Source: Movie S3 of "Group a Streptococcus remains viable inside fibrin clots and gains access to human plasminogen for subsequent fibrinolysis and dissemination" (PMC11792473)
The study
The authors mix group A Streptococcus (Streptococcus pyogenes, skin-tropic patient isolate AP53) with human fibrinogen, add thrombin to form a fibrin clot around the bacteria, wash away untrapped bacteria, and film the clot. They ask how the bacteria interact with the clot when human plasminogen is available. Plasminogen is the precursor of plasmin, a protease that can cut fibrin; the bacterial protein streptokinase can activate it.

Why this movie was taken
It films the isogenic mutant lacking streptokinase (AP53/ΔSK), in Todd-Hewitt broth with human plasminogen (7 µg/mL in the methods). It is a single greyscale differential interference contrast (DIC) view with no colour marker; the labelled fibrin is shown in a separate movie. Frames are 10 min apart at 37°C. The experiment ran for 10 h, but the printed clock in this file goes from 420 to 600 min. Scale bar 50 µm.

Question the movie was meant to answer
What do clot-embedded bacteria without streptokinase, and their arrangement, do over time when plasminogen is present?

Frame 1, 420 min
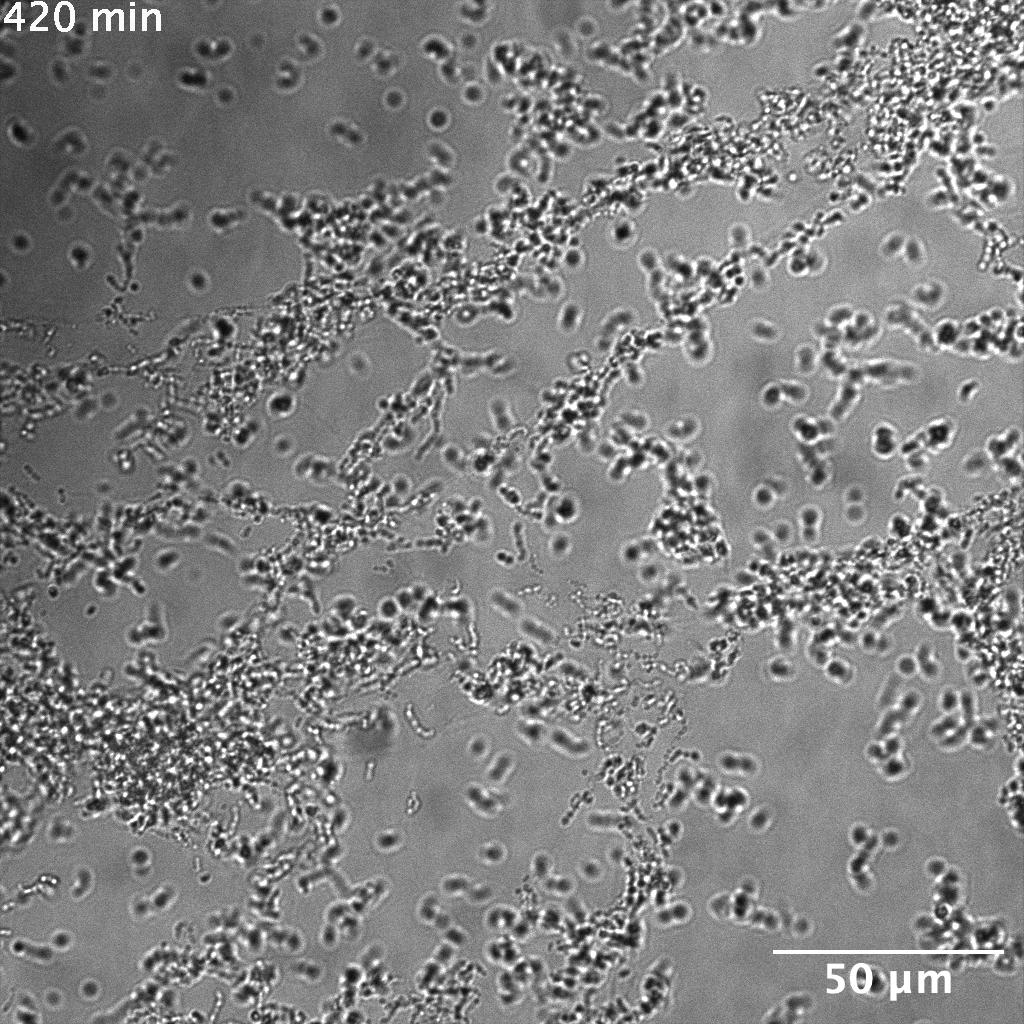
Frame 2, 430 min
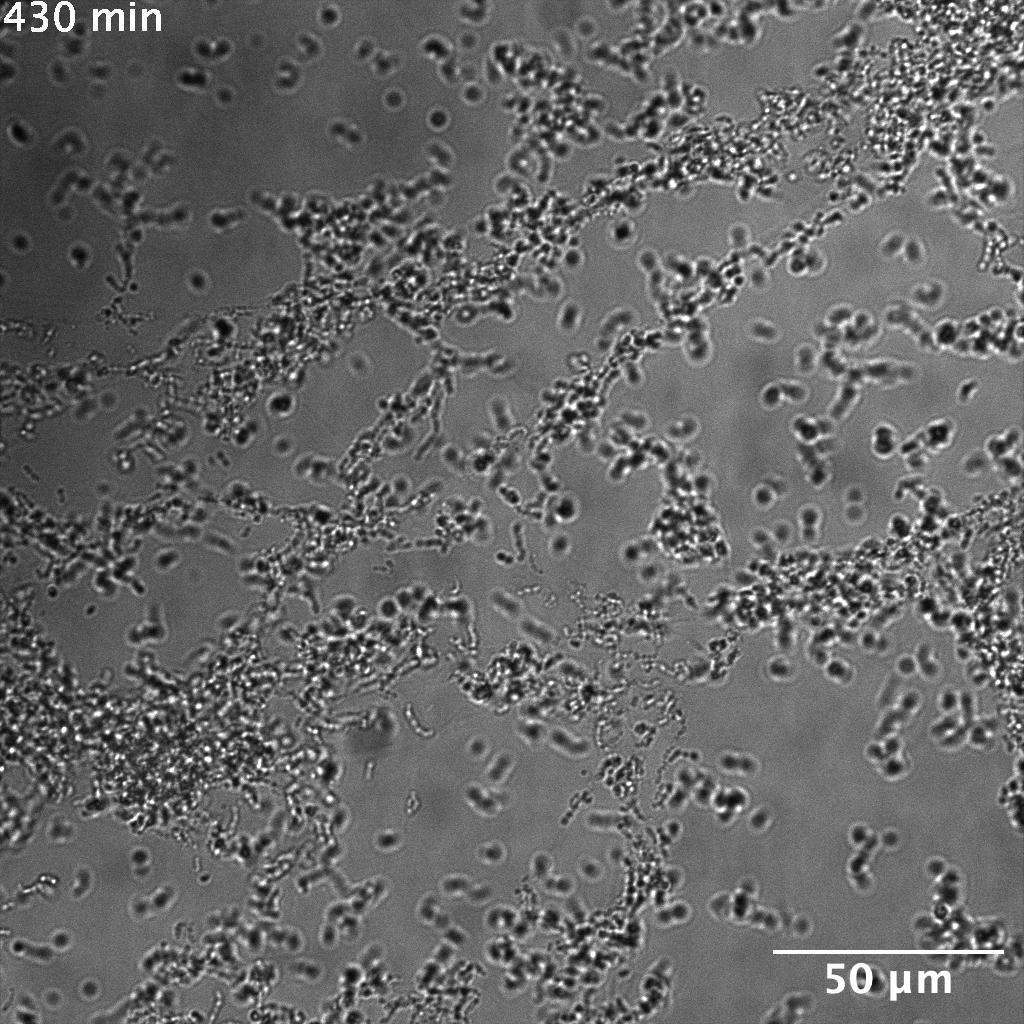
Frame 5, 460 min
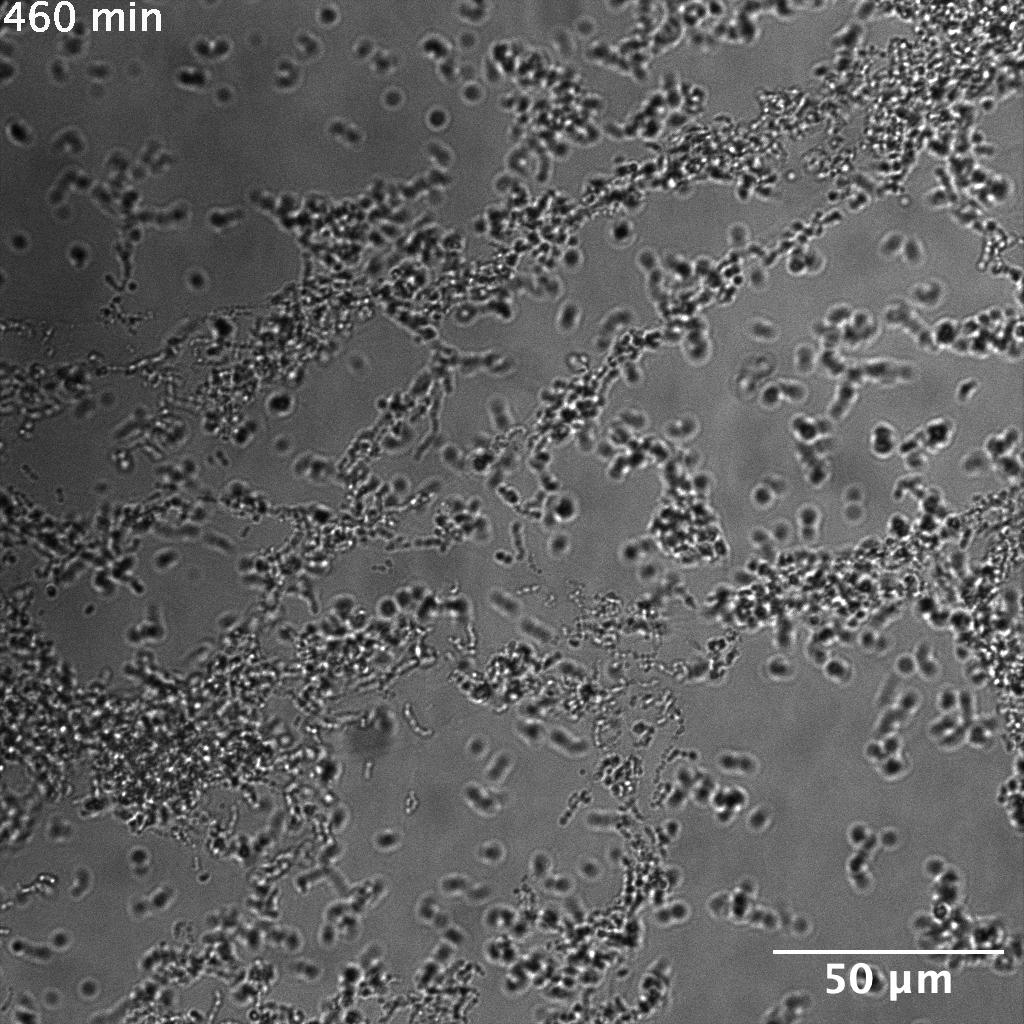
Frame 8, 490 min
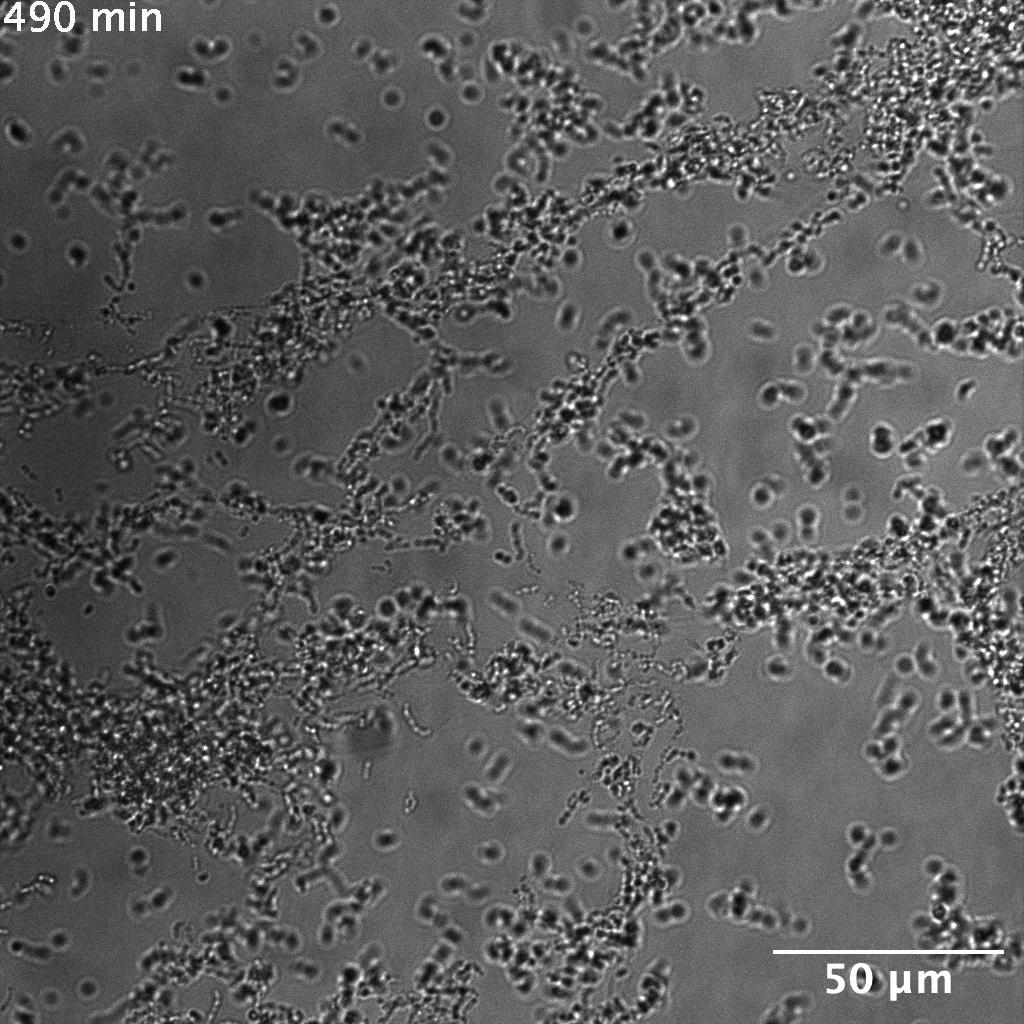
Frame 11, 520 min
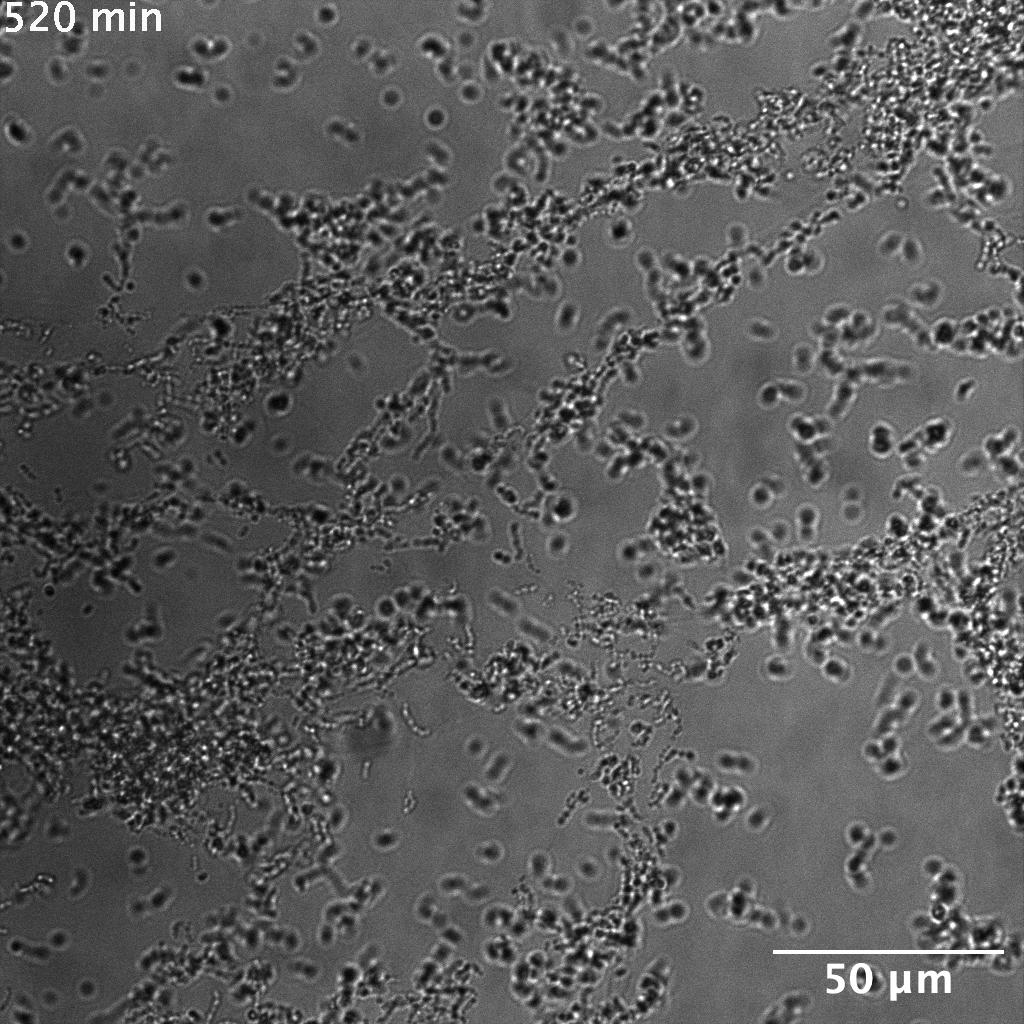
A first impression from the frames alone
Lone pairs are still pairs after seven hours in warm rich broth, so growth may have been poor long before the movie starts. The frames show many isolated single cocci, pairs and short chains at 420 min, with no clear lengthening to 600 min. Non-motile chain-forming cocci that grow leave their daughters beside them. From established growth behaviour, even a doubling time of one to two hours over the unseen seven hours should turn a lone pair into a long chain or small microcolony. The surviving pairs therefore suggest (inference) that these cells divided little since they came to rest. Late settling could also supply them, but only three obvious arrivals are seen in three hours and just one stays. It would follow that the dense cords are more likely collected clumps than colonies grown in place, unless growth differs between the two sites. Shed daughters, breakage of chains, or heavy settling earlier remain possible.

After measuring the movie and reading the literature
Clot-trapped strep pairs stay pairs, as already reported
Isolated strep bacteria in the clot do not visibly multiply during the filmed three hours, and the paper itself prints the same arrangement from time zero and reports suspended growth.

Group A Streptococcus grows as chains, and because it cannot swim, daughters normally stay beside their mothers. A lone pair that survives for hours in warm rich broth suggests little division.

Two limits come first. No movie I opened contains visible bacterial growth, so sensitivity was tested only by synthetic duplication. And this file lacks its first 420 minutes, so no cell could be traced from arrival.

The observation holds. Of 70 isolated objects in the mutant movie, 67 changed less than 1.5-fold in dark signal from 420 to 600 min (median 1.03, shape correlation 0.97). Duplicated copies gave 1.49 and 0.82, and were separable in 61 of 70. Pairs in focus remain two cells. Most lone objects are blurred, so their constancy is firmer than their cell number. A smaller-patch version was less sensitive and had 8 of 74 objects above 1.5, mostly faint discs.

The interpretation, little growth long before 420 min, is also supported. Fig. 2 prints this field at 0, 2 and 4 h with the same clusters and scattered small objects. That weighs against late settling and against cords grown during imaging, though not against growth in the three hours of preparation. In the wild-type movie without plasminogen, 126 of 127 objects stayed below 1.5-fold from 120 to 600 min, median 1.00. Its signal rose 1.30-fold in the first hour, when drift was largest; I infer focus settling, since the cells look alike at 0, 300 and 600 min.

None of this is new. A viable, growth-suspended state is the paper's central claim: the Fig. 2 caption says 'without growth or movement' over 10 h, the movie captions repeat it, and plating gave about 5 million mutant CFU with little change from 4 to 8 h. Fig. S1 could not be displayed, but Movie S5 shows the same condition. Other clot papers that I opened deal with killing, survival or escape.

A side point is only a lead. The authors write that rapid growth is seen only after the clot dissolves. Yet lone wild-type cells lying free after lysis look unchanged: 4 of 4 picked in Movie S1 over 180 min, and several in Movie S2 over 270 min. This was judged by eye, because automated tracking there failed on moving clumps and background. What stops growth is untested: fibrin, stationary inoculum, washing, dye and light all remain possible. Unlabelled, unclotted bacteria from the same inoculum, filmed and plated alongside, would decide.

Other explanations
1. Late settling supplied the pairs: against, scattered lone objects and the same clusters are printed at 0, 2 and 4 h and untrapped cells were washed off before filming. Not traced cell by cell. About 4%.
2. Cells divide and shed daughters: against, dark fraction of the main field is flat at 0.198-0.200, objects keep their shape and reported plate counts are flat. About 2%.
3. Growth hidden by defocus or vertical chains: about 9 of 70 objects could not be distinguished from a doubling; flat counts argue against it. About 4%.
4. Growth in the cords but not the spaces: flat total dark fraction argues against it for 420-600 min, but dense areas could saturate this measure; before 420 min only Fig. 2 speaks to it.
Cause of arrest, all untested here: fibrin entrapment (the authors' reading), stationary overnight inoculum and washing, amine-reactive dye for 2 h, light. Methods in checks.

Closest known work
PMC11792473 (source, opened): nearest; same strain, movie, field and conclusion. Left as new: only the lone-pair argument, a different route to the same result.
PMC6120194 (opened in passages): stationary-phase S. pyogenes AP1 in plasma clots in Todd-Hewitt broth; release, survival and killing over 1-2 h; no single-cell growth tracking.
PMC4161043 (opened in passages): review of clots immobilising and killing S. pyogenes; killing rather than viable arrest.
PMC8230121 (opened in passages): same group's live imaging with AP53 added to fibrin clots, not embedded; no growth-arrest statement in the passages seen.
PMC8490960 (opened in passages): growth arrest linked to S. pyogenes antibiotic persisters in agglomerates; no fibrin.

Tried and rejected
First segmentations caught halos and filled 64-71% of the main field; discarded. Threshold area in S5 was unstable (63 of 232 objects above 1.6-fold and 59 below 0.4 at 600 min) because fibrin texture was detected; replaced by patch signal with a higher threshold. Measuring S5 from 0 min gave a 1.30-fold early rise; repeated from 120 min it is flat. In S1 correlation falls to 0.71-0.84 and 18 of 29 objects drop below 0.8, since parts of moving clumps and clot were included. In S2 most of the 23 detections shown were background shading, so its number is not used. S6 as a growth control: red area rises 0.17 to 0.27 with a brightness change and then barely moves; unusable. A search for dye effects on division found no direct test.

